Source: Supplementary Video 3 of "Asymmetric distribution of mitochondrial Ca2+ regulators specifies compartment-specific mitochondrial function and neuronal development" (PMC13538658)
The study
The authors culture mouse cortical pyramidal neurons, electroporated at E15.5 and imaged at 15–21 days in vitro, and compare how mitochondria in axons and dendrites handle calcium.

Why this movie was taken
It tests the role of calcium stored in the endoplasmic reticulum (ER). Mitochondria in dendrites carry mito-jGCaMP8m, a matrix calcium sensor that is brighter when calcium rises, shown in pseudocolour. Top: control dendrite. Bottom: dendrite in CPA, which blocks the SERCA pump that refills the ER. Right: intensity over time for each; the two vertical axes differ. An electrode near the soma gave 10 pulses at 10 Hz, twice, about 7 min apart; low TTX suppressed spontaneous activity. Labels mark "1st Stim." and "2nd Stim."; each plot spans 30 s, and imaging was at 2 Hz. The two recordings appear to be joined, so the interval is not shown. The pulse time within each recording is not stated. Scale bar probably 5 µm (from the matching figure).

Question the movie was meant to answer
How does mitochondrial calcium in dendrites respond to each of the two stimulations, with and without CPA?

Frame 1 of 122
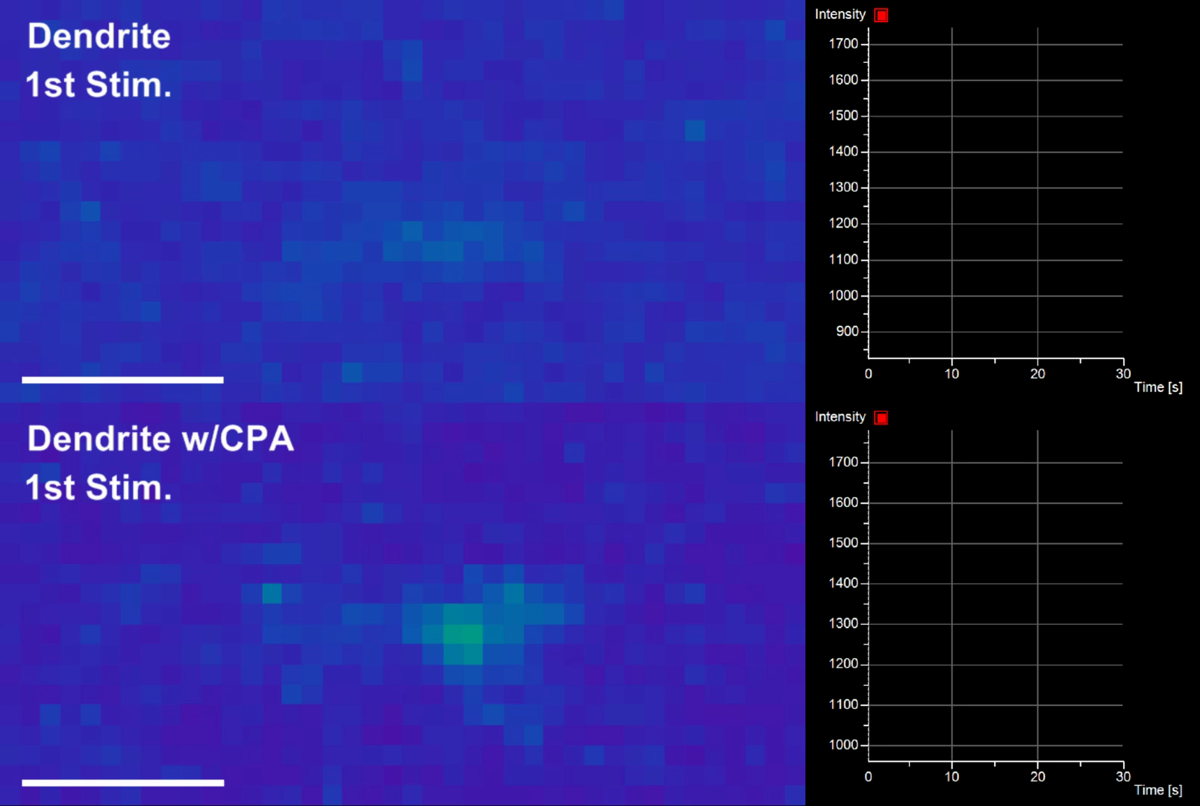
Mitochondria in these two cortical dendrites are at or near rest, with little free calcium in the matrix. In the control dendrite, mito-jGCaMP8m barely lifts a short, elongated patch above background. The CPA dendrite holds a more distinct patch a few micrometres long, probably one mitochondrion or a small cluster. Its stronger signal could mean higher resting calcium, but more sensor or better focus would look the same, so the two cells cannot be ranked from this. Neither plot has begun to draw, and nothing yet shows a response.

From other work, action potentials that invade a dendrite open voltage-gated calcium channels. Mitochondria then take up calcium through the uniporter (MCU), driven by their membrane potential, and export it more slowly. The exchanger NCLX is the usual candidate for that export, but this study reports that knocking it down leaves release from dendritic mitochondria unaffected, so the exporter here is open. Because MCU has low affinity at resting cytosolic levels, it works best close to a calcium source, either plasma-membrane channels or ER contacts where ryanodine or IP3 receptors release stored calcium. SERCA refills that store; with it blocked by CPA, the ER gradually leaks empty.

Two identical trains about 7 min apart therefore ask whether dendritic mitochondria depend on ER calcium, and whether a first response changes the second. CPA could also raise cytosolic calcium by removing SERCA clearance.

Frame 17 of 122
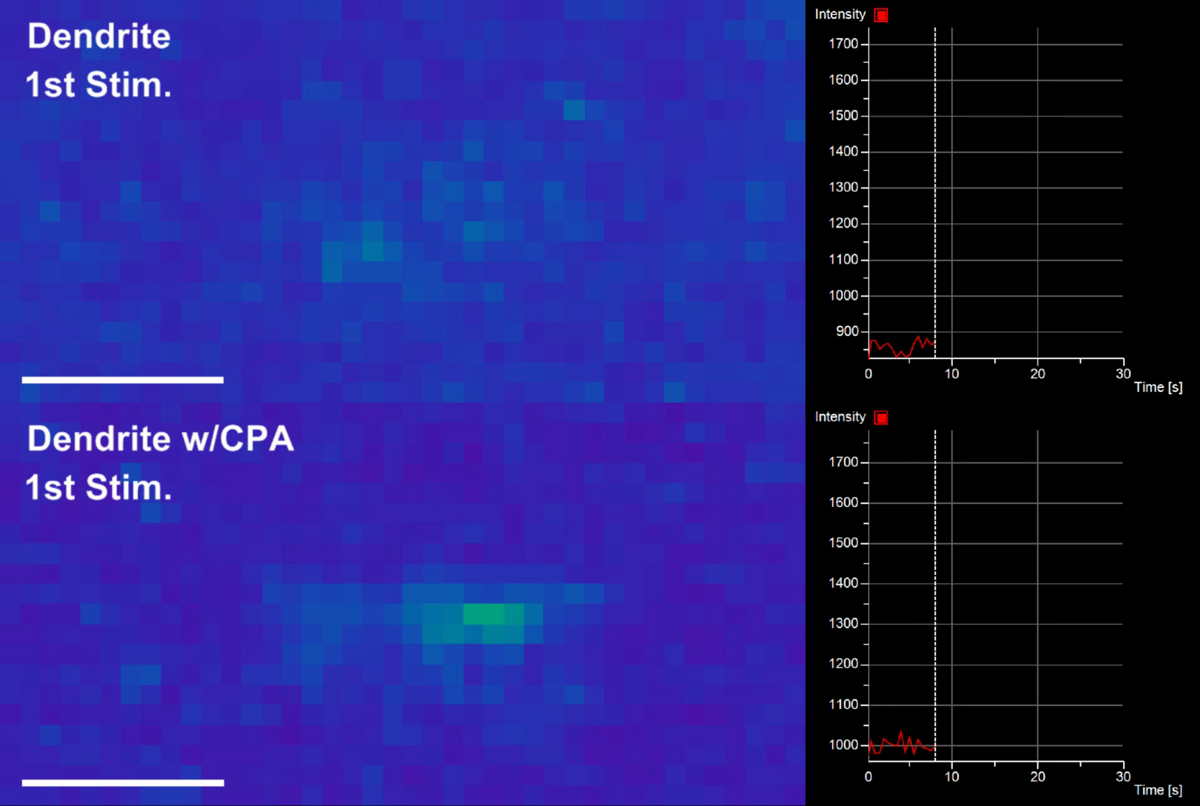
Mitochondria in both dendrites stay at rest for the first 8 s, with matrix calcium neither spiking nor drifting. Mito-jGCaMP8m wavers around 830–890 in the control and 980–1030 with CPA, and neither wobble builds from one sample to the next. Either the train has not yet been delivered or it has produced no detectable uptake; the traces cannot say which.

This quiet fits suppressed spontaneous firing under low TTX, with too little calcium near MCU to drive net uptake. In the CPA dendrite, the lack of a climb argues against a large ongoing ER leak loading the matrix over these seconds. The store may have emptied before recording, or be leaking slowly enough for export to keep pace.

The CPA dendrite's signal also stays in place, with a dimmer extension along the same axis, as expected of a stationary, elongated dendritic mitochondrion or a close row of them. Each dendrite now has its own baseline for judging a response.

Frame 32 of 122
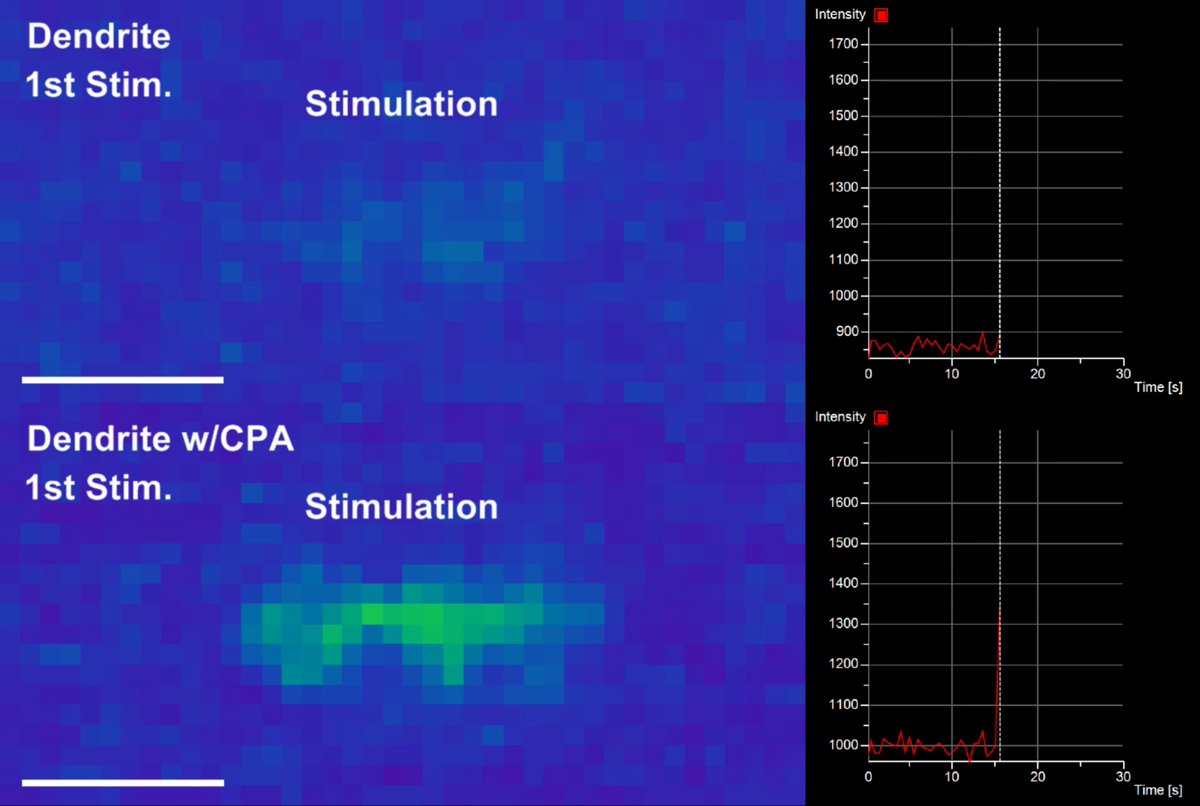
Mitochondria in the CPA dendrite have begun taking up calcium as the train is marked, while the control's show no clear response yet. After a flat baseline to about 15 s, CPA-side mito-jGCaMP8m jumps from roughly 1000 to 1340 within about one 0.5 s sample. The control, near 880, stays within its earlier wobble. The "Stimulation" label shows that the quiet seconds before were true pre-stimulus rest.

In the CPA dendrite, the dim extension brightens together with the resting patch, over about 9 µm, so the matrix loads along the whole row rather than from one end, at least at this sampling. Such speed probably reflects spikes opening voltage-gated channels and MCU taking up the entering calcium. It suggests that ongoing SERCA refilling is not needed for this first uptake, though leftover ER calcium or lost SERCA clearance could contribute. The control may simply lag, by biology or by up to a sample of timing, so its silence is not yet a failure.

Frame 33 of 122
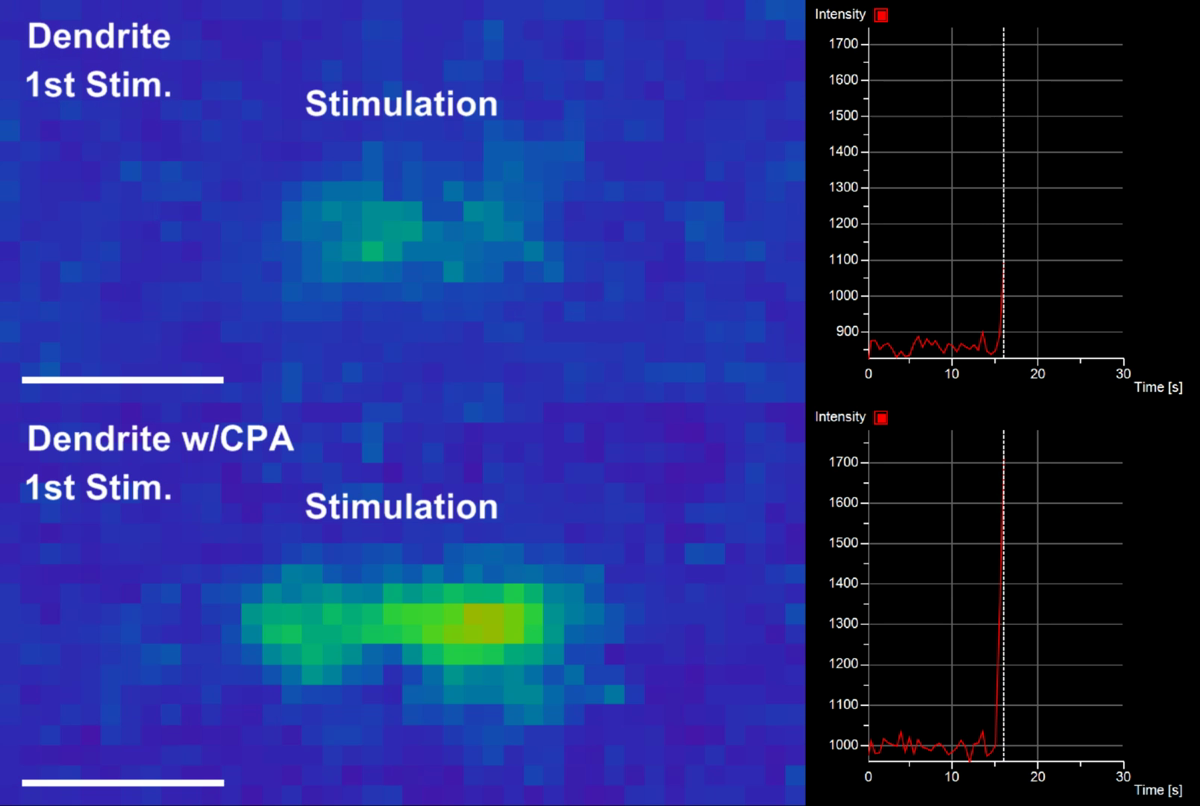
Mitochondria in both dendrites are now taking up calcium, so the control's silence at the previous sample was a short lag rather than a failure. Control mito-jGCaMP8m climbs from about 880 to 1090, well beyond its resting wobble, while the CPA dendrite goes on from about 1340 to near 1700. Ten pulses at 10 Hz last about 1 s, or two samples, so MCU is probably still loading the matrix while spikes arrive, with influx outrunning export.

Loading is uneven: the control brightens most in one part of its row, and the CPA dendrite's strongest signal is now in one segment, although the whole row stays raised. Local calcium supply, MCU content or sensor level could explain this.

The CPA rise is larger so far, which argues against a need for active SERCA in this first uptake. Whether CPA enhances uptake cannot be judged from one dendrite each, with neither peak yet established.

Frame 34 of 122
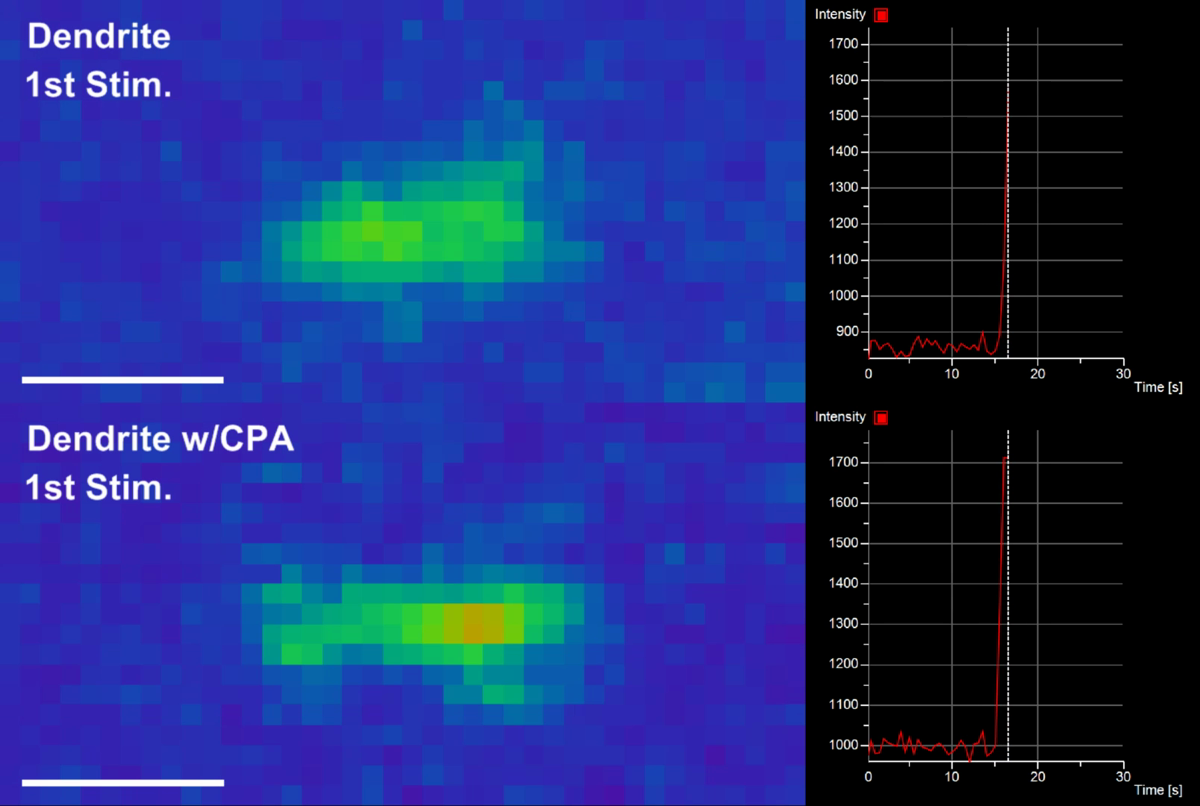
Mitochondria in the control dendrite are now loading calcium fastest, while those in the CPA dendrite have nearly stopped gaining. Control mito-jGCaMP8m climbs from about 1090 to near 1550–1600, and the two segments that had responded separately join into one raised row about 6 µm long. The CPA signal levels near 1710; its strongest segment holds while parts of the row dim slightly.

The "Stimulation" label lasted two samples, matching a 1 s train, so the control's steepest gain falls at or just after its end. MCU may still be drawing on residual cytosolic calcium or on ER release triggered by spike entry, though half-second sampling and sensor lag could also delay the rise. The CPA plateau suggests that export has caught up with falling influx; sensor saturation is possible.

The CPA lead noted earlier was mostly timing: both dendrites have now gained roughly 700 units, so this first uptake looks largely intact with SERCA blocked.

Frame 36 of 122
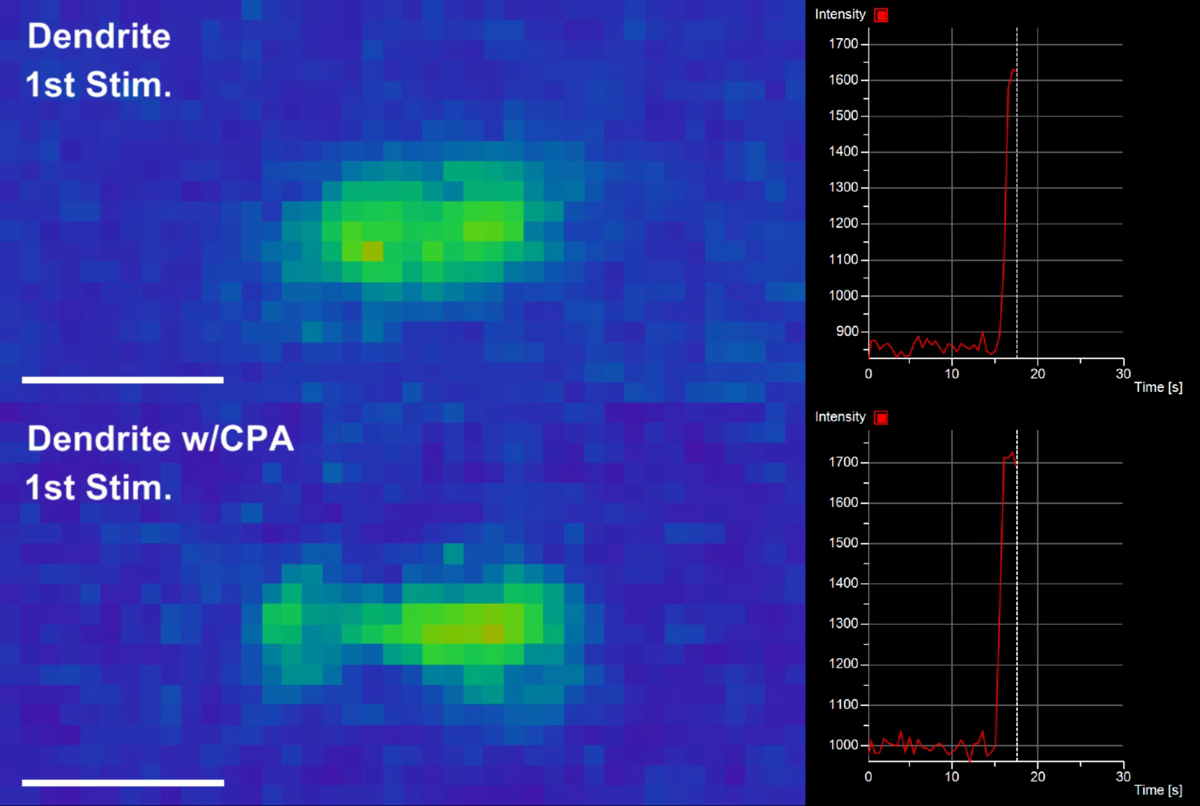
Mitochondria in both dendrites have reached the top of their first response, with calcium entry and export now close to balanced. Control mito-jGCaMP8m gains only slightly more and levels near 1630, while the CPA signal holds at about 1710–1725 and may dip at the last sample, though by no more than its resting wobble. The control therefore peaks roughly a second after the train and the CPA dendrite sooner.

The matrix stays loaded after firing should have stopped. This probably reflects slow export and calcium buffering in the matrix, perhaps with residual cytosolic calcium still feeding MCU; sensor saturation could also flatten the top. Control mitochondria remain brightest in two segments, and the CPA dendrite in one long segment with a weaker neighbour, so loading is still uneven along each row.

With gains of roughly 770 in control and 720 with CPA, the first peak survives SERCA block in this dendrite. Clearance, and the second train, remain untested.

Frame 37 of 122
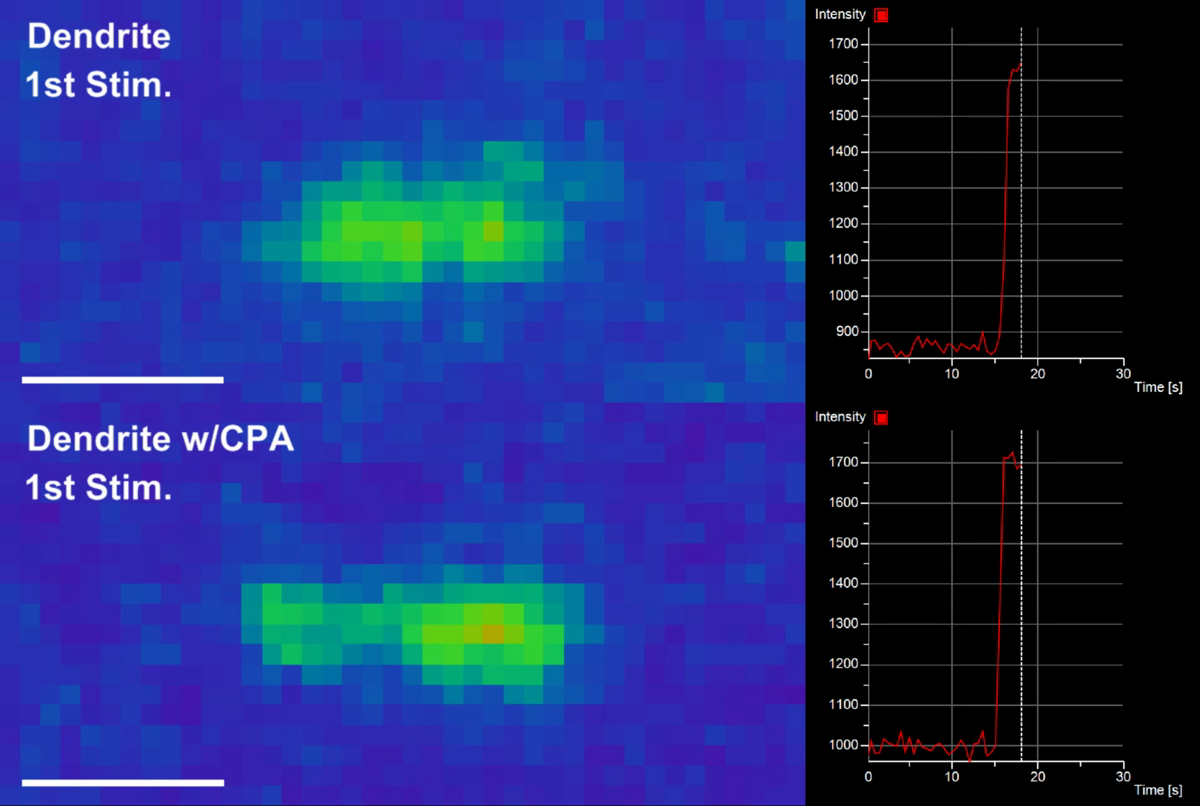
Mitochondria in both dendrites hold their calcium load through this half second, more than a second after the train should have ended. Control mito-jGCaMP8m edges up to about 1640, while the CPA signal slips from about 1725 to near 1690, a drop no larger than its resting wobble, so matrix clearance has not clearly begun in either dendrite.

The same segments stay loaded: two in the control, and one strong segment with a weaker neighbour under CPA. The brightest spots within them shift only as much as sampling noise would allow, which gives no sign of calcium spreading along the row.

Because uptake took only a second or two, this hold fits export being much slower than MCU entry, although residual cytosolic calcium or a near-saturated sensor could also sustain it. With SERCA blocked, the matrix can therefore stay loaded at least this long; whether it empties sooner than in the control needs later samples.

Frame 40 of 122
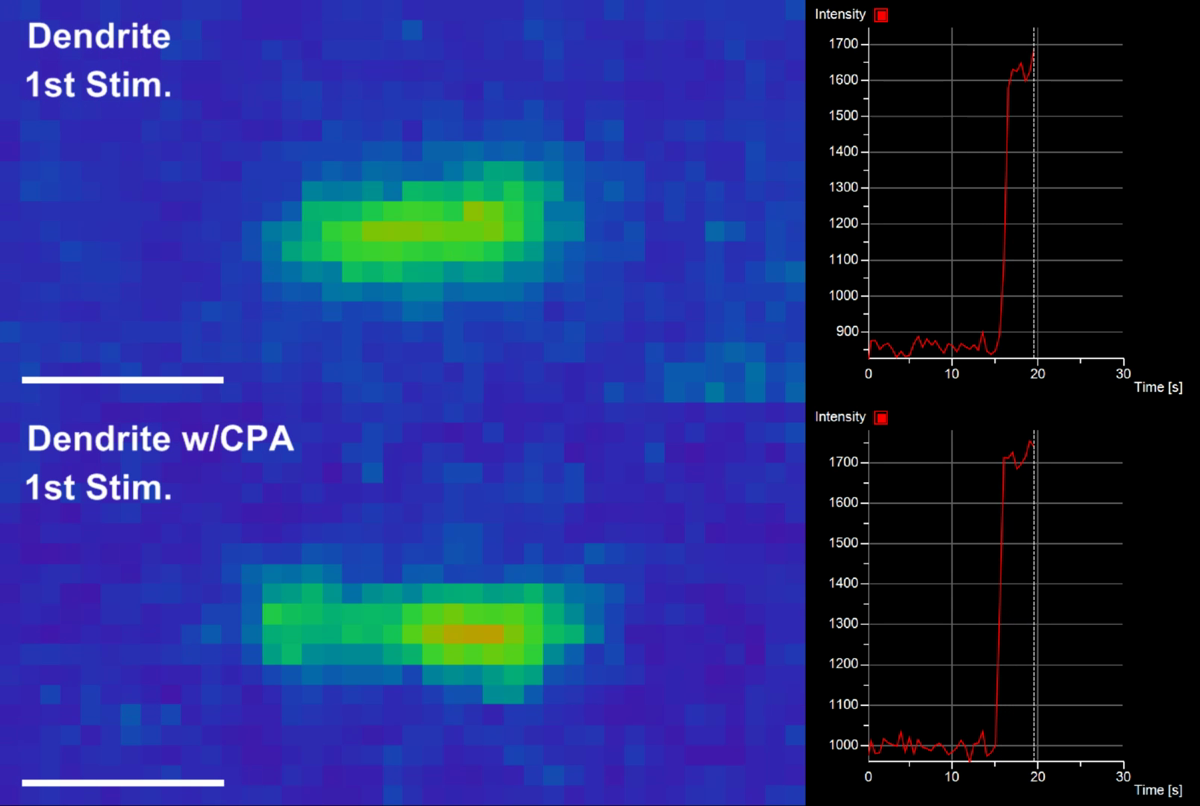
Mitochondria in both dendrites are still holding their calcium load about 3 s after the train should have ended, and neither has begun sustained clearance. Control mito-jGCaMP8m dips to about 1600 and recovers to near 1680, while the CPA signal turns up from about 1690 to around 1740–1750. The small CPA decline noted earlier was therefore not the start of emptying. These swings are close to the resting wobble, so a slow further gain is possible but not established.

The control's two bright segments now look like one continuous ridge, but their separation flickers between samples, so this is not evidence of calcium spreading or of mitochondria joining. The CPA dendrite keeps its strong segment and weaker neighbour.

The longer hold favours slow export, probably with matrix buffering or a small residual influx roughly balancing it; a near-saturated sensor could still hide modest losses. Active SERCA refilling is evidently not required to sustain the load over these seconds in this dendrite.

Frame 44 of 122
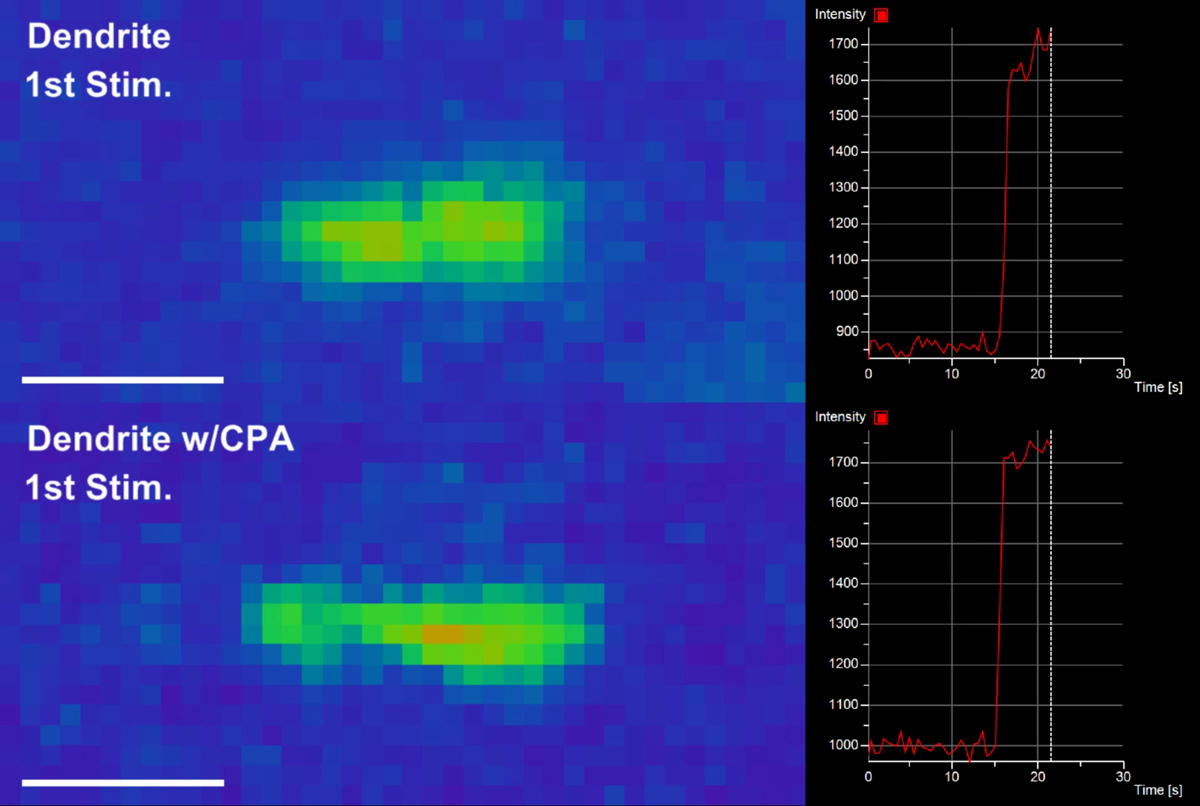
Mitochondria in both dendrites still hold a full load about 5 s after the train, and a small second gain in the control is probably better focus rather than more calcium. Over these 2 s, control mito-jGCaMP8m reaches about 1745, dips to about 1690 and returns to roughly 1735, above the earlier 1600–1650 shelf. The row sharpens as this happens: its width narrows from about 2.1 to 1.8 µm and its bright core gains far more than the plotted mean, as expected when a blurred mitochondrion comes into focus. A faint structure at the edge of the control field, raised since the train, also brightens a little. Focus cannot exclude a real late gain, but it removes the need for one.

The CPA dendrite holds at about 1730–1755, only some 30–40 above its first shelf, so any late gain there is barely resolved.

Entry and export therefore look close to balanced in both, perhaps with MCU still drawing on residual cytosolic calcium. Late ER release in the control, and its loss under CPA, cannot be inferred from this difference. Total gains are now roughly 870 in control, perhaps inflated by focus, and 750 with CPA, so most of the first response still survives SERCA block, and clearance has begun in neither.

